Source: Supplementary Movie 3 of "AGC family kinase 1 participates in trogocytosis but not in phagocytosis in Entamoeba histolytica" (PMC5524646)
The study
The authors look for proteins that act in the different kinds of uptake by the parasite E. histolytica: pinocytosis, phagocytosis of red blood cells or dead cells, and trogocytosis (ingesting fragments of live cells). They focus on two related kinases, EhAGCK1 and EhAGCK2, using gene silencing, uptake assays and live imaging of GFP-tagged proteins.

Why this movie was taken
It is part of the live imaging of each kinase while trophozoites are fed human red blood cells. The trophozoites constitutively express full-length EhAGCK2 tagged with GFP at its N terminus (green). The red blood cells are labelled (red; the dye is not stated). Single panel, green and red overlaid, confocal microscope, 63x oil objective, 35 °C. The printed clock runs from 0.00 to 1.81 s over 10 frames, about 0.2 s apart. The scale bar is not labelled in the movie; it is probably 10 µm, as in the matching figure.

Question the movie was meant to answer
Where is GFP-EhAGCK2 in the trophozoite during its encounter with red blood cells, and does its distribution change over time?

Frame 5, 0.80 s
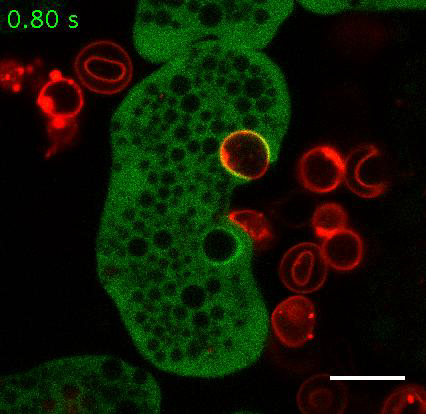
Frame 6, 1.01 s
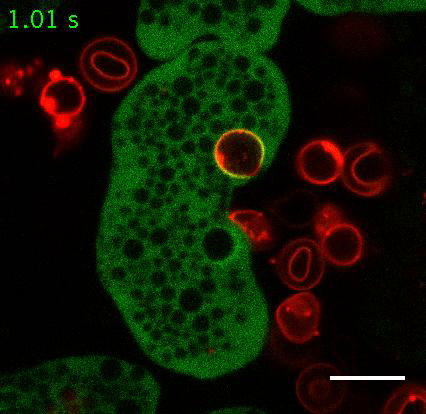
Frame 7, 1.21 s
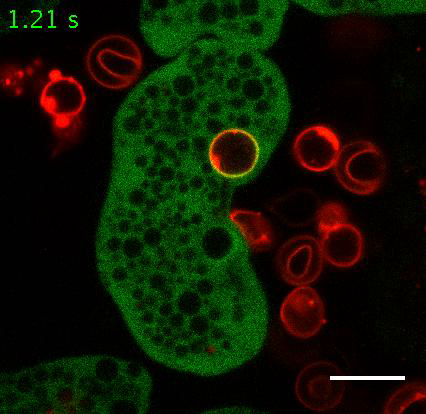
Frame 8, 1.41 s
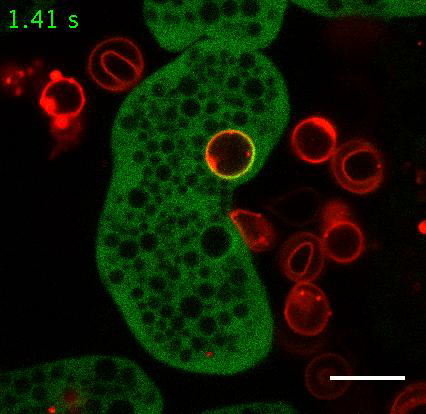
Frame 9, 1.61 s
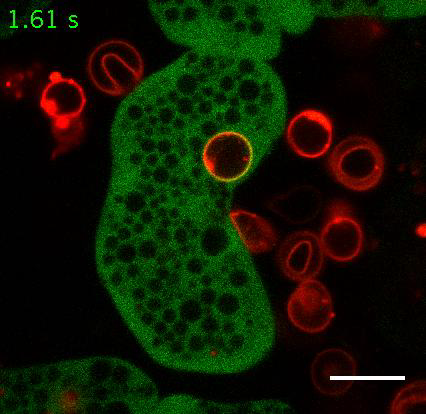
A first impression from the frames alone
EhAGCK2 moves as a front from the cup base to the closure site and is then lost there in turn. Seen: the kinase line extends with the lips. The base (interior side) weakens while the outward and lower side is strongest at frames 7-8, after apparent closure. That side then fades quickly in frames 9-10, leaving a faint, nearly even ring. The unlabelled vacuole also kept its surface-facing side longest. Inference: kinase level follows membrane age, or closure gives a last local pulse. Transient local PtdIns(3,4,5)P3 could explain it, but lipids are not labelled. The kinase may therefore serve sealing or early maturation as well as cup extension.

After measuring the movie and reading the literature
Kinase leaves new food vacuole from its base first
As an amoeba swallows a red blood cell, a kinase coats the membrane as the lips advance, thins first at the deepest part and lasts longest where the mouth closed; the authors already report this base-first loss for swallowed dead cells.

When this amoeba swallows a red blood cell, GFP-EhAGCK2 lines the membrane touching the prey. The first reader said the line travels with the lips, fades first at the base, is strongest on the last-closed side and is then lost there in turn. In the one complete red-cell event, that is what the pixels show. Background-subtracted signal in the last sector to be covered rises to 360 at frame 7, when the ring is complete in section. The base slides from 376 to 253 over frames 4-10. The outward side peaks at 582 in frame 8 and falls to 363 in frame 9.

Two tests the claim needs cannot be run: there is no uniform marker of the amoeba's membrane, and no lipid reporter. The nearest control is the red cell's own label, which stays level or rises in the outward sector while green falls. Cytosolic GFP is constant and the label patch does not rotate.

I tested the order directly. Bins covered later lose signal later (Spearman 0.83, 21 of 24 bins; neighbouring bins are not independent and loss must follow covering). This went against my own first draft, which had stressed that outward sectors fall together between frames 8 and 9. That near-synchrony appears in 1 of 3 events. A fixed dwell time also fails: early-covered membrane lasts 3 to 7 frames or more, the last-covered about 3. Base loss is patchy; two base-side bins never crossed the threshold. The frame 8 peak is no proof of a closure pulse, because the lips reached 597 at frame 4.

The order is the same in all three EhAGCK2 events measured: this red cell, the unlabelled vacuole (weak; it shrinks and may leave focus) and the dead CHO cell of Movie 7. Movie 5 cannot test it. EhAGCK1 shows no such front in 2 of 2 movies. By eye, Supplementary Fig. 17b fits poorly.

The authors have seen this. They write that EhAGCK2 starts to dissociate from the base of new phagosomes, and Supplementary Fig. 18 draws arrows from base to closure pole for a dead CHO cell. For red cells they report rapid loss without its direction. EhPTEN1 also gathers on the closing side before vanishing, and macrophage cups clear actin from the base first.

So the observation is sound and the ordering inference fits, but cause and function are untested. What remains is a numbered red-cell example of a reported pattern. The printed seconds may be mis-scaled.

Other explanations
1. Optical or geometric asymmetry (about 10% as main cause). For: one confocal section, vacuole-free brighter outward cytosol, and the Movie 7 phagosome shrinks in section in frames 6-8. Against: local background is subtracted, the RBC red ring is flat where green falls. No uniform amoeba-membrane marker exists, so it is not excluded.
2. Local pulse at closure (about 10%). For: 420 to 582 at 0-30 degrees after the ring looks closed. Against: not above the earlier lip level, and the mouth may have been open outside the plane.
3. Release triggered by closure all at once (about 10%). For: four outward sectors fall together between frames 8 and 9. Against: across all bins loss follows covering order (0.83); the vacuole fades gradually and Movie 7 in stages, so synchrony appears in 1 of 3 events.
4. Bleaching, rolling or bleed-through (under 3%).
5. Clock scale: printed 0.2 s steps may be mis-scaled; a cup in Supplementary Fig. 11b barely advances over about 27 s. Order is safe, rates are not.

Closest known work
PMC5524646 (source, opened): nearest. Same kinase, same base-to-closure loss marked with arrows for dead CHO cells. Left over: the same order in one RBC event, with numbers.
PMC9122207 (opened): EhPTEN1 is at the leading edge, concentrates on the closing side of the dead-CHO phagosome just after closure, then disappears; different protein.
PMC4634337 (opened): in macrophages actin and active Rac/Cdc42 leave the cup base first, actin last at the scission site; different cell and markers.
PMC3531509 (opened): EhCaBP3 and myosin IB at the closure site in erythrophagocytosis; no base-first loss of a kinase in the passages read.
PMC11642994 (opened): EhAGCK biochemistry; repeats that both kinases leave after uptake.
PMC7614961 (not opened, search abstract only): PIP3 domains reach almost to the lip of Dictyostelium macropinocytic cups.

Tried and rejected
My first draft argued that loss is nearly synchronous and therefore not ordered by membrane age. The direct test came out against that, so the claim was withdrawn to a minor rival. Raw sector peaks mix in outward cytosol and were replaced by; a check subtracts a fixed 73, not local cytosol as its label says. Bleaching, rolling, bleed-through and simple defocus were rejected. Frame 1 not fitted (RBC grazed). Movie 7 sectors are maxima around a hand-placed centre. Not possible here: a uniform amoeba-membrane marker, lipid reporters, volumes.

